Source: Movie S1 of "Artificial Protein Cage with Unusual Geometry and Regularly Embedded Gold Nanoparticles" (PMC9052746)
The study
The authors make artificial protein cages in vitro from an engineered ring-shaped bacterial protein, TRAP (11 identical subunits, mutations K35C/R64S), by incubating it with gold nanoparticles. They characterise the smaller of two cage forms, TRAP-SC, known from earlier work to be about 16 nm across. No cells are involved.

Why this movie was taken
High-speed atomic force microscopy (HS-AFM) was used to follow purified small cages with and without the reducing agent DTT. This movie is the condition without DTT. It is a single panel with a clock in seconds; there is no fluorescent marker. HS-AFM records surface topography, so brighter colour presumably means greater height (no colour scale is given). The caption gives 0.5 frames per second; the printed clock runs from 0 to 102 s, and many file frames are duplicates. Scale bar 10 nm.

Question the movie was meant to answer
What happens, if anything, to the shape, size and height of a small cage during repeated scanning without DTT?

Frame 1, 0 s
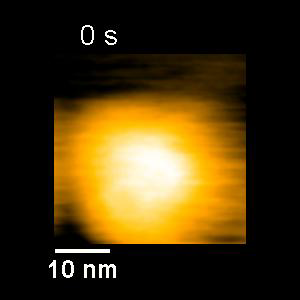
The object is a single TRAP-SC cage, a hollow protein shell assembled in vitro and lying on a support while a sharp tip taps across it. Its building block, TRAP, is a bacterial ring of 11 subunits that normally binds RNA to regulate tryptophan genes. The K35C mutation gives every subunit a cysteine thiol. In the larger TRAP cage, earlier work showed that such cysteines on neighbouring rings are bridged by single gold(I) ions, S–Au–S, rather than by extensive protein–protein contacts; the small cage is probably held together by related gold–thiol chemistry. DTT would compete for that gold. Without it, this run asks whether the bonds withstand repeated tapping alone.

At the start the cage appears intact: it stands as one compact, rounded dome, with a high core roughly 15–17 nm across, close to the known 16 nm. The lower skirt, reaching about 25 nm or more, is probably the tip's width added to the particle's flanks. The summit is off-centre, with a slightly lower shoulder beside it, which could reflect cage tilt, uneven ring arrangement or tip shape. Individual rings are not resolved, and without a height scale only relative height can be followed.

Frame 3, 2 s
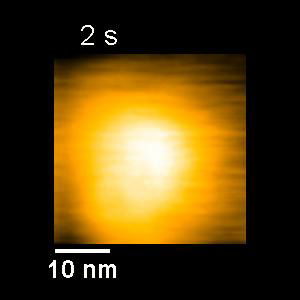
The cage stays in one piece under the tip but does not sit in quite the same place: its summit shifts by about 2–3 nm, mostly between 1 and 2 s, and its outer flank on that side advances further. The opposite edge of the high core barely moves, so the core looks slightly longer, perhaps 18–20 nm instead of about 16. A cage rocking or sliding on a weak attachment could produce this, as could a small flexing of the shell. Stage drift, or movement while the scan lines are being collected, could also stretch its outline, and no second particle is available as a reference.

The high summit and lower shoulder keep their relative orientation, so the cage probably has not rolled over, though a fixed tip shape could also preserve that pattern. No ring or fragment separates and the dome does not collapse, so nothing yet suggests that the presumed gold–thiol links are failing.

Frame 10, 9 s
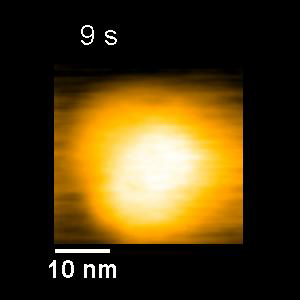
The cage holds together through another seven seconds of tapping, and its motion looks like wandering rather than progressive damage. Its core drifts slightly one way until about 4 s, then back by roughly 3–4 nm by 7 s and settles. Loose attachment to the support could allow this, but the recorded field's edges also shift within the panel, so the frames were probably realigned and position is a poor guide to real sliding.

The slight lengthening at 2 s does not grow: the core remains roughly 17–19 nm across, so the shell is not being steadily stretched or flattened. The lower shoulder rises relative to the summit, especially by 8–9 s, making the top broader and more even. The cage may have tilted a little or its upper rings flexed, although a changed height range or tip contact could do the same. No ring detaches and no dent opens, consistent with intact gold–thiol links, though the links themselves are not visible.

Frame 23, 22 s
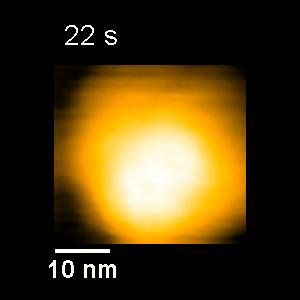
The cage keeps its shell closed, but the height pattern across its top fluctuates. The levelling I noted at 8–9 s does not last. By 11 s the original summit again stands above the shoulder, the top broadens at 13 s, and from 16 to 20 s the summit is compact with the shoulder clearly lower. Between 20 and 22 s the shoulder rises to match or slightly exceed it. A back-and-forth change points to reversible tilting or rocking on the support, or to elastic flexing of rings, rather than accumulating damage. The last step coincides with a jump in the field edges, so altered tip contact or height scaling could also contribute.

The high core stays about 16–19 nm across, with no lasting spread or dent. A faint low patch beside the cage from 13 to 20 s appears as the field shifts; it is probably support or adsorbed material, since no piece is seen leaving the shell. Tapping alone has not visibly opened the cage.

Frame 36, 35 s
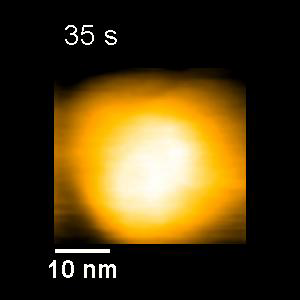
The cage keeps its closed shell through 13 more seconds of tapping, and its top goes on fluctuating without a net trend. The shoulder that rose at 22 s stays slightly the higher side at 24 s, so that levelling lasted more than one image. The summit side regains height by 26–28 s, the two are nearly even at 31 s, the original summit dominates at 33 s, and the top is broad again at 35 s. Failing links should give a one-way change, so this alternation fits small rocking or elastic give better, although variable tip contact remains possible. The clock advances one second per new image, although the caption's rate implies two, so faster motions would be missed.

The high core stays roughly 17–19 nm across, and no ring departs. The flank that looked extended and streaky at 22 s is rounded again by 24 s, so that was probably a brief scanning disturbance rather than shell spreading. The cage's top reaches the upper end of the display range in every image so far, so each image is probably scaled to its own highest point. A cage that sank as a whole would then look unchanged; only its shape and internal relief can be followed.

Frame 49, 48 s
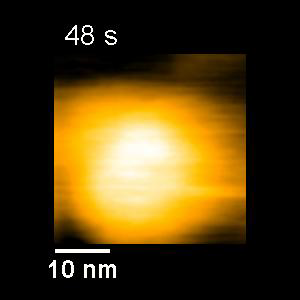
The cage stays closed through another 13 seconds of tapping, while the scan drifts beneath it and its height pattern turns. From 35 to 39 s the top is broad and nearly even. From 42 s the shoulder slowly loses relative height, and the original summit dominates by 44–46 s. Over 42–48 s the whole cage also moves about 3 nm across the view. The low patch on the support beside it moves the same way by about the same amount, so this is scan drift, not the cage sliding.

Relative to the cage itself, the summit shifts only about 2 nm between 46 and 48 s, but the direction of the high side turns by roughly 60°, almost all in the last image. A small tilt or turn on a loose attachment could do this, as could ring flexing. Line-to-line streaks cross the shoulder and one flank at 48 s, so a change in tip contact is at least as likely.

The high core remains about 17–19 nm across, with no dent or departing ring, so nothing indicates broken gold–thiol links. The steady spacing between cage and patch again fits support material rather than a shed fragment.

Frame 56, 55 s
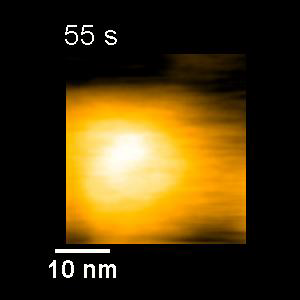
The cage does not open after the change at 48 s, and its new height pattern lasts. The streaks across its shoulder are largely gone by 49 s, so that disturbance was brief, yet the summit stays on the side it reached instead of returning. The top broadens at 50 s and narrows into a compact, oblique ridge by 55 s while the rest stays lower. A small tilt that persists, flexed rings or an altered tip could each hold this pattern.

The summit travels another 2–3 nm across the view from 48 to 53 s, but the cage moves about 1.5 nm the same way and the low patch on the support follows. Most of that travel is therefore scan drift, which is carrying the cage toward the edge of the scanned area; less than about 1 nm is left for the summit moving on the cage itself.

The high core remains closed and roughly 15–17 nm across. At 54–55 s a low, streaky skirt spreads from the flank away from the summit. It probably reflects poor tip tracking or a loosely held particle; displaced protein cannot be excluded, but no distinct ring separates and the core shows no matching gap. The shell still appears to withstand tapping without DTT.

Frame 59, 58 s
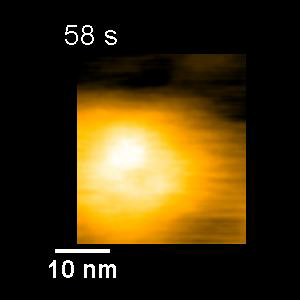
The cage stays closed and settles into a similar pose, with its summit still on the side it reached after the earlier shift. The oblique ridge of 55 s broadens at 56 s, then contracts by 57–58 s into a rounder peak, while the shoulder stays lower. At 57 s the peak ends abruptly along a single scan line, so the particle or tip contact probably jumped partway through that image; some of the reshaping may therefore be a scanning effect.

By 58 s a very shallow dip separates the summit from the shoulder. It could be a gap between rings or the central hole of one ring, but it is too faint and brief to assign, or to call a breach. The high core is still about 16–18 nm across, and the low skirt recedes somewhat without leaving a distinct fragment. That favours poor tracking or loose attachment over protein spilling from the shell, with no sign that the gold–thiol links are failing.

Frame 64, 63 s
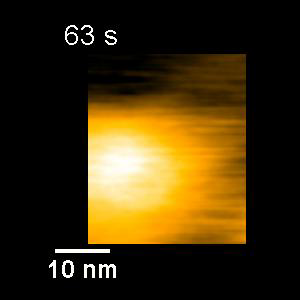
The cage keeps a closed top, and the shallow dip noted at 58 s proves transient, so a lasting opening between rings is unlikely. The dip is clearest at 59 s, when the summit spreads into an oblique ridge facing a raised streak on the shoulder. It fades at 60–61 s, and by 62–63 s the shoulder slopes smoothly away from the summit. Rings briefly flexing apart and relaxing could do this, but so could a small tilt or a change in tip contact.

The summit and the cage's flank shift together by about 1.5–2 nm, so this looks like drift or slight sliding rather than a new roll. By 63 s the summit is stretched along the scan lines and the skirt is streaky again, probably from unstable tracking. The field edge now cuts off one flank, so full width cannot be measured and a loss there would be missed; the visible core shows no collapse or departing ring.

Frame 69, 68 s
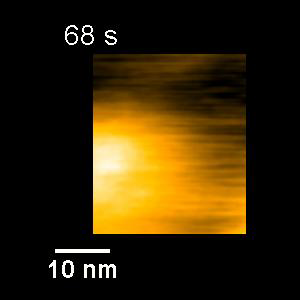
The cage is now running out of the scanned area, so its apparent lowering at 68 s cannot be read as a change in the shell. From 63 to 66 s the high core still reaches about 14–16 nm from the cropped edge; by 68 s only about 9 nm remains that high. But until 67 s the cage's own top reached the upper end of the display range in every image, and at 68 s nothing in view does. The highest point in that scan therefore probably lies outside the panel, where about 7 nm of the scanned area is hidden on the far side, and the cage looks lower against it. The pattern on the cage, a summit with a lower shoulder, hardly changes between 66 and 68 s, which fits rescaling better than a sunken shoulder. Poor tip tracking, seen as streaks and a raised skirt, probably adds to it.

At 64 s a dip a few nanometres wide lies in the shoulder within a partial rim, and a similar hollow returns faintly at 67 s. It could be a TRAP ring's central hole or a gap between rings. Its return makes a real surface feature a little more likely, but it does not widen, and no ring is seen leaving.

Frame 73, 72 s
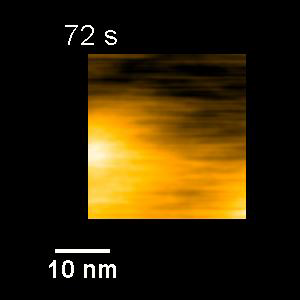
The cage seems to rise at 69–70 s and sink again at 71–72 s, but these swings are probably in the height scale rather than the shell. At 69–70 s the summit comes back near the upper end of the display range and the high area spreads to about 11–12 nm from the cropped edge, including part of the shoulder. At 71–72 s nothing on the visible cage comes near that limit, and summit and shoulder dim together, leaving a compact peak of roughly 6–7 nm. That is what is expected if something taller, or a tracking spike, in the unseen part of the scan sets the scale of those images. Rocking or elastic yielding under the tip is possible but not needed.

A raised patch at the far field corner at 72 s is a candidate. It appears in an image that shows more of that side than the one before, so a neighbouring particle reaching in from beyond the panel is likely; no piece is seen travelling there from the cage. The hollow does not clearly return, which weakens the case for a fixed opening. A broad, streaky skirt persists, so tracking is still poor, and damage on the part of the cage that is out of view cannot be tested.

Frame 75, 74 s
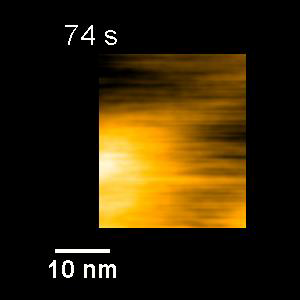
The cage brightens and dims again within about 2 s, repeating the pattern of 69–72 s, and this again probably reflects scaling and tracking more than the shell moving. At 73 s the summit is back near the upper end of the display range, a tongue of raised signal runs about 15 nm from the cropped edge, and the shoulder regains relative height, with a shallow dip between them. By 74 s the tongue is gone and summit and shoulder are both lower. The tongue lies along the scan lines, so it is probably a tracking error; rocking or flexing rings cannot be excluded.

The summit's 2–3 nm shift largely follows the field edges, so it is mostly realignment, not sliding. The outer skirt is less extensive by 74 s, without a fragment separating. The raised patch at the field corner is lost at 73 s and barely present at 74 s, but both images hide more of that side than at 72 s, so its absence does not show that it moved. A fixed neighbour at the panel's edge remains likely. The cropped flank still leaves damage untestable there.

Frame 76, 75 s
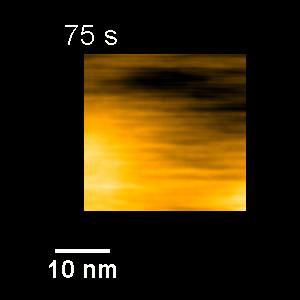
The cage loses its distinct summit within about 1 s and looks the most even it has since the images became cropped, but this cannot be taken as a flattened shell. The sharp peak at 74 s is replaced by two weak highs about 6 nm apart. Measured from the field edges, which moved by roughly 3 nm, these lie close to the former summit and shoulder. Nothing in the panel comes near the upper end of the display range, so the tallest point of this scan lies out of view and compresses whatever relief the cage has. The true summit may also have passed beyond the scanned edge.

The raised patch at the field corner is strong again and now nearly matches the cage, in an image that shows about 2.5 nm more of that side than the one before. This fits the flank of a taller neighbouring particle just outside the panel, which would explain why the cage dims as the patch appears. Loose protein is less likely, and no piece is seen travelling from the cage. Tilting or yielding of the upper rings cannot be excluded, but one image with an unknown scale does not establish collapse or broken gold–thiol links.

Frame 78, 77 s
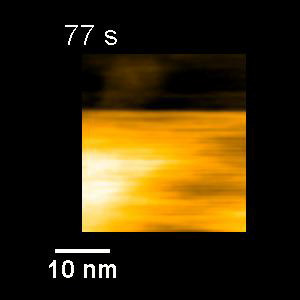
The cage stands clearly above its surroundings again, so the flattening at 75 s was not a lasting collapse. By 76 s the high area again extends roughly 8–9 nm from the cropped edge. At 77 s it consists of two lobes about 4–5 nm apart, one drawn out toward the shoulder, with a shallow notch between them. The lobes are stretched along the scan lines, so poor tracking probably shapes them; they could also be neighbouring parts of the shell exposed by tilting or flexing, but rings cannot be identified.

At 77 s, apparent height jumps along one straight line across the whole field, support included. No protein edge would do this. On the cage's side of the line the support is raised and streaky, as it has been for many seconds; beyond it the support is low and clean, and the faint patch is visible again. The tip or feedback therefore changed state mid-scan, which suggests that much of the recent skirt came from the tip rather than from spread protein. Heights across the line cannot be compared.

The raised corner patch remains at 76 s but is hardly distinct at 77 s amid the unstable baseline, so it says little about a neighbour. No ring is seen leaving, but this cropped image can neither establish nor exclude partial damage.

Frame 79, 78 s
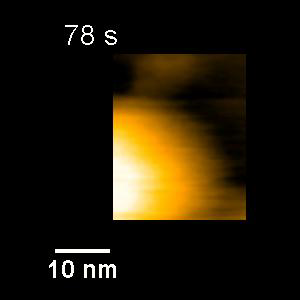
The cage shows a rounded, closed flank again within about 1 s, so the split, streaky top at 77 s was mostly a faulty scan, not a shell coming apart. The two lobes and the notch between them merge into one continuous high region that reaches about 7 nm from the cropped edge. From there the shell slopes smoothly down to the support, which is low again now that the height jump across the field has gone. A shell that had lost rings would be unlikely to recover this outline so quickly.

The cage appears to move about 5–6 nm, but the field edge and a faint patch on the support move with it, so this is realignment rather than sliding. The summit now meets the cropped edge, leaving much of the cage unseen. The visible side fits a shell that withstands tapping without DTT, but damage on the hidden side, and the cage's full width, cannot be judged.

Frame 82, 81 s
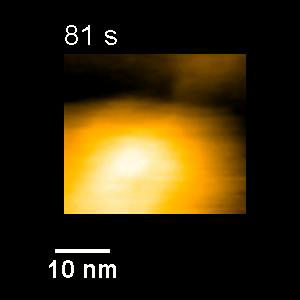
The cage proves to be closed on most of the side that was hidden at 78 s, so the feared loss of protein there is not seen. Little changes at 79 s. The view then recovers ground quickly at 80–81 s, when nearly 9 nm more of the scanned area comes into the panel. The cage and the faint patch beyond it both move well inward from the cropped edge, so this is mainly drift or recentring of the scan rather than the cage crawling.

The top is broad at 80 s, with a point drawn out along one scan line, probably a tracking error. By 81 s the cage is again a rounded dome, with a high core of about 16 nm, an oval summit and a slightly lower shoulder. A shell of this size and outline fits my reading that the apparent lowering at 68–75 s came from height scaling, cropping and poor tracking, with lasting ring loss unlikely. The near flank is still cut off, and absolute height remains unknown.

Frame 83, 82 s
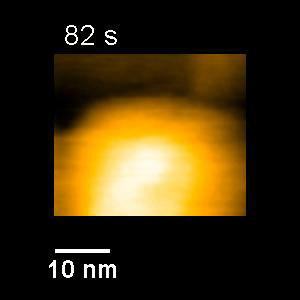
The cage now shows a second flank that was cut off at 81 s, and it is closed there too. The shell slopes continuously down from the high core and bare support appears beyond its rounded corner, so no protein is visibly missing on that side. The high core is about 16 nm wide, close to the known cage size. The cage and the faint patch beyond it shift together by about 3 nm, so this is drift or realignment, not sliding.

The top changes modestly: the oval summit lengthens into an oblique ridge about 11–13 nm long, running toward the edge that is still cropped, with the shoulder slightly lower beside it. Similar ridges came and went at 55 and 59 s, so slight tilting or elastic flexing is more likely than new damage, though tip contact could contribute. Repeated tapping without DTT has still not visibly opened the shell; the cropped edge and absolute height remain untested.

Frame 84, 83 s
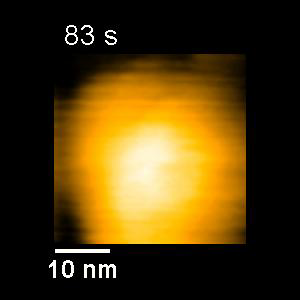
The cage now shows nearly all of its top, and the shell is closed on the side that was still cropped at 82 s. About 5 nm more of the scanned area comes into view there, and the high core slopes down toward the edge with low support at both corners; only the foot of that flank remains cut off. The core measures about 16–17 nm in both directions, so after 83 s of tapping without DTT its width still matches the intact cage, with no sign of a missing ring.

The oblique ridge shortens to a more compact summit with the shoulder slightly lower, again consistent with small tilting or elastic flexing. The far flank spreads roughly 2 nm further from the core, but it is streaked along the scan lines and steps at one of them, so poor tracking is likelier than yielding protein. The faint patch moves outward with the cage, favouring drift over sliding. Absolute height remains unknown.

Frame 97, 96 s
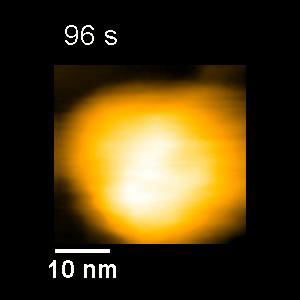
The cage shows its most complete, cleanest outline in some time, and it is closed: 96 s of tapping without DTT has not visibly opened it. By 85 s the streaky flank seen at 83 s has become a smooth, rounded slope, and the top regains strong relative height within about one image. Protein would not re-form a shell that way, so better tip tracking or height scaling is the likely cause, supporting my view that the earlier spreading was poor tracking. The high core reads about 18–20 nm; the slight widening probably follows the same change in contrast.

The summit lengthens into an oblique ridge, with a shoulder lobe beside it and a shallow notch between them. The lobe is most extended at 86–87 s. The notch is present from 84 s onward, shallowest at 87 s, and from 88 to 96 s it keeps a similar depth while its position shifts only slightly around the top. It may mark a gap between rings or a ring's central hole, so the cage has probably nearly kept its orientation, only tilting, turning or flexing slightly; a tip shape could mimic this. The notch does not deepen progressively, and no ring leaves.

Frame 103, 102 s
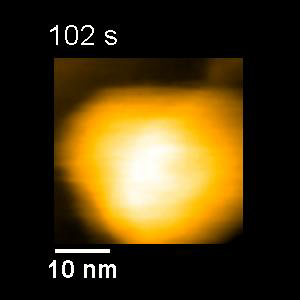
The cage ends the run still closed, so about 102 s of tapping without DTT has not visibly broken it open. Its high core stays roughly 18–20 nm across, within the spread seen since 85 s and only slightly above its starting width, and no ring leaves or sinks.

The oblique ridge persists. Its highest point moves about 5 nm between 96 and 97 s, from one end toward the middle, and then stays near there, but the two places are almost equally high, so the change in relief is small. The shallow notch beside the ridge also creeps a little further around the top by 99–102 s without steadily deepening or widening. A slight tilt, a slow turn of the cage on its support or elastic flexing of the upper rings could do this, as could changing tip contact. A growing tear is less likely.

Overall, the cage's shape changes were small or reversible, consistent with its presumed gold–thiol links holding. This is one cage, however, with each image probably scaled to its own highest point and no direct view of the bonds, and only comparison with DTT can test their role.

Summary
TRAP-SC is a hollow shell assembled from 11-subunit protein rings. Each subunit carries an engineered cysteine, and earlier work on the larger TRAP cage showed S–Au–S links between rings (PMC8512669); related gold–thiol links presumably hold this cage together. Without DTT, the tip's tapping is the main challenge to them.

The cage starts as a rounded dome with a high core of about 15–17 nm. Until 46 s its summit and shoulder exchange relative height without a trend. From 42 s the cage and a low patch on the support drift together toward the edge of the scan, so this is not sliding. At 48 s the high side turns by roughly 60° within one image, amid streaks, and keeps that direction to 58 s. From 68 to 77 s the cage is partly out of view, tracking is poor, and its apparent falls and recoveries are probably changes of height scale. Tracking returns abruptly at 77 s. By 81–83 s the returning flanks are closed and the core measures about 16–17 nm. A ridge and shallow notch then persist, and the cage ends closed at 102 s, about 18–20 nm across. No ring is seen leaving.

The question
The movie answers this partly. Shape and size hold: the cage stays a closed, rounded particle, with no lasting opening or lost ring (compare 0, 33, 84 and 102 s). Its core width stays near 15–20 nm, and the slightly larger final value lies within the uncertainty from contrast and tracking. Height is not answered: in nearly every image where the cage is fully in view its top just reaches the display limit, so each image is probably scaled to its own highest point, and even a substantial uniform loss of height could be missed. Images from about 63 to 80 s are cropped or unstable, so only the recovery at 81–84 s argues against damage then.

The paper's companion movie, presumably the run with DTT, shows what breakdown looks like. There a cage is dismantled from one side between about 46 and 62 s and is only a low cluster of ring-sized patches by 70 s. Nothing like that happens here. The contrast supports the gold–thiol links as what keeps the cage intact, but it is one cage in each condition. In a related TRAP cage, held by gold(I) at a different cysteine, DTT likewise caused disassembly under HS-AFM (PMC9585630).

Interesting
1. The cage may have turned on its support. Its high side turns about 60° at 48 s, lies on the opposite side at 84 s from where it was at 0 s, and then turns roughly another 40° by 102 s. Weak attachment would allow turning without breakage. Confidence is low, since the first change comes with streaks and the reversal falls within the poorly tracked interval, so a changed tip could do the same. Test: image beside a fixed marker, and vary surface charge or tether the cage.

2. A shallow notch persists from 84 to 102 s, and hollows appear briefly at 58–59, 64 and 67 s. They could be gaps between rings or a ring's central hole. In the companion movie a similar notch deepens into a C-shaped top over 14–30 s, before that cage comes apart; here it stays shallow. A notch that deepens might be an early sign of links failing. Confidence is low, as tip shape could mimic it. Test: follow notch depth in many cages with calibrated height, with and without DTT, and compare with AFM images simulated from a cage structure.

3. The summit and shoulder trade relative height back and forth over the first 46 s while the outline stays the same. Gold-bridged rings, with little protein contact between them, could act as hinges and let the shell give elastically. Confidence is low, as rocking or tip contact would look alike. Test: ramp the tapping force while recording calibrated height and tracking error, and compare cages joined by other linkers.

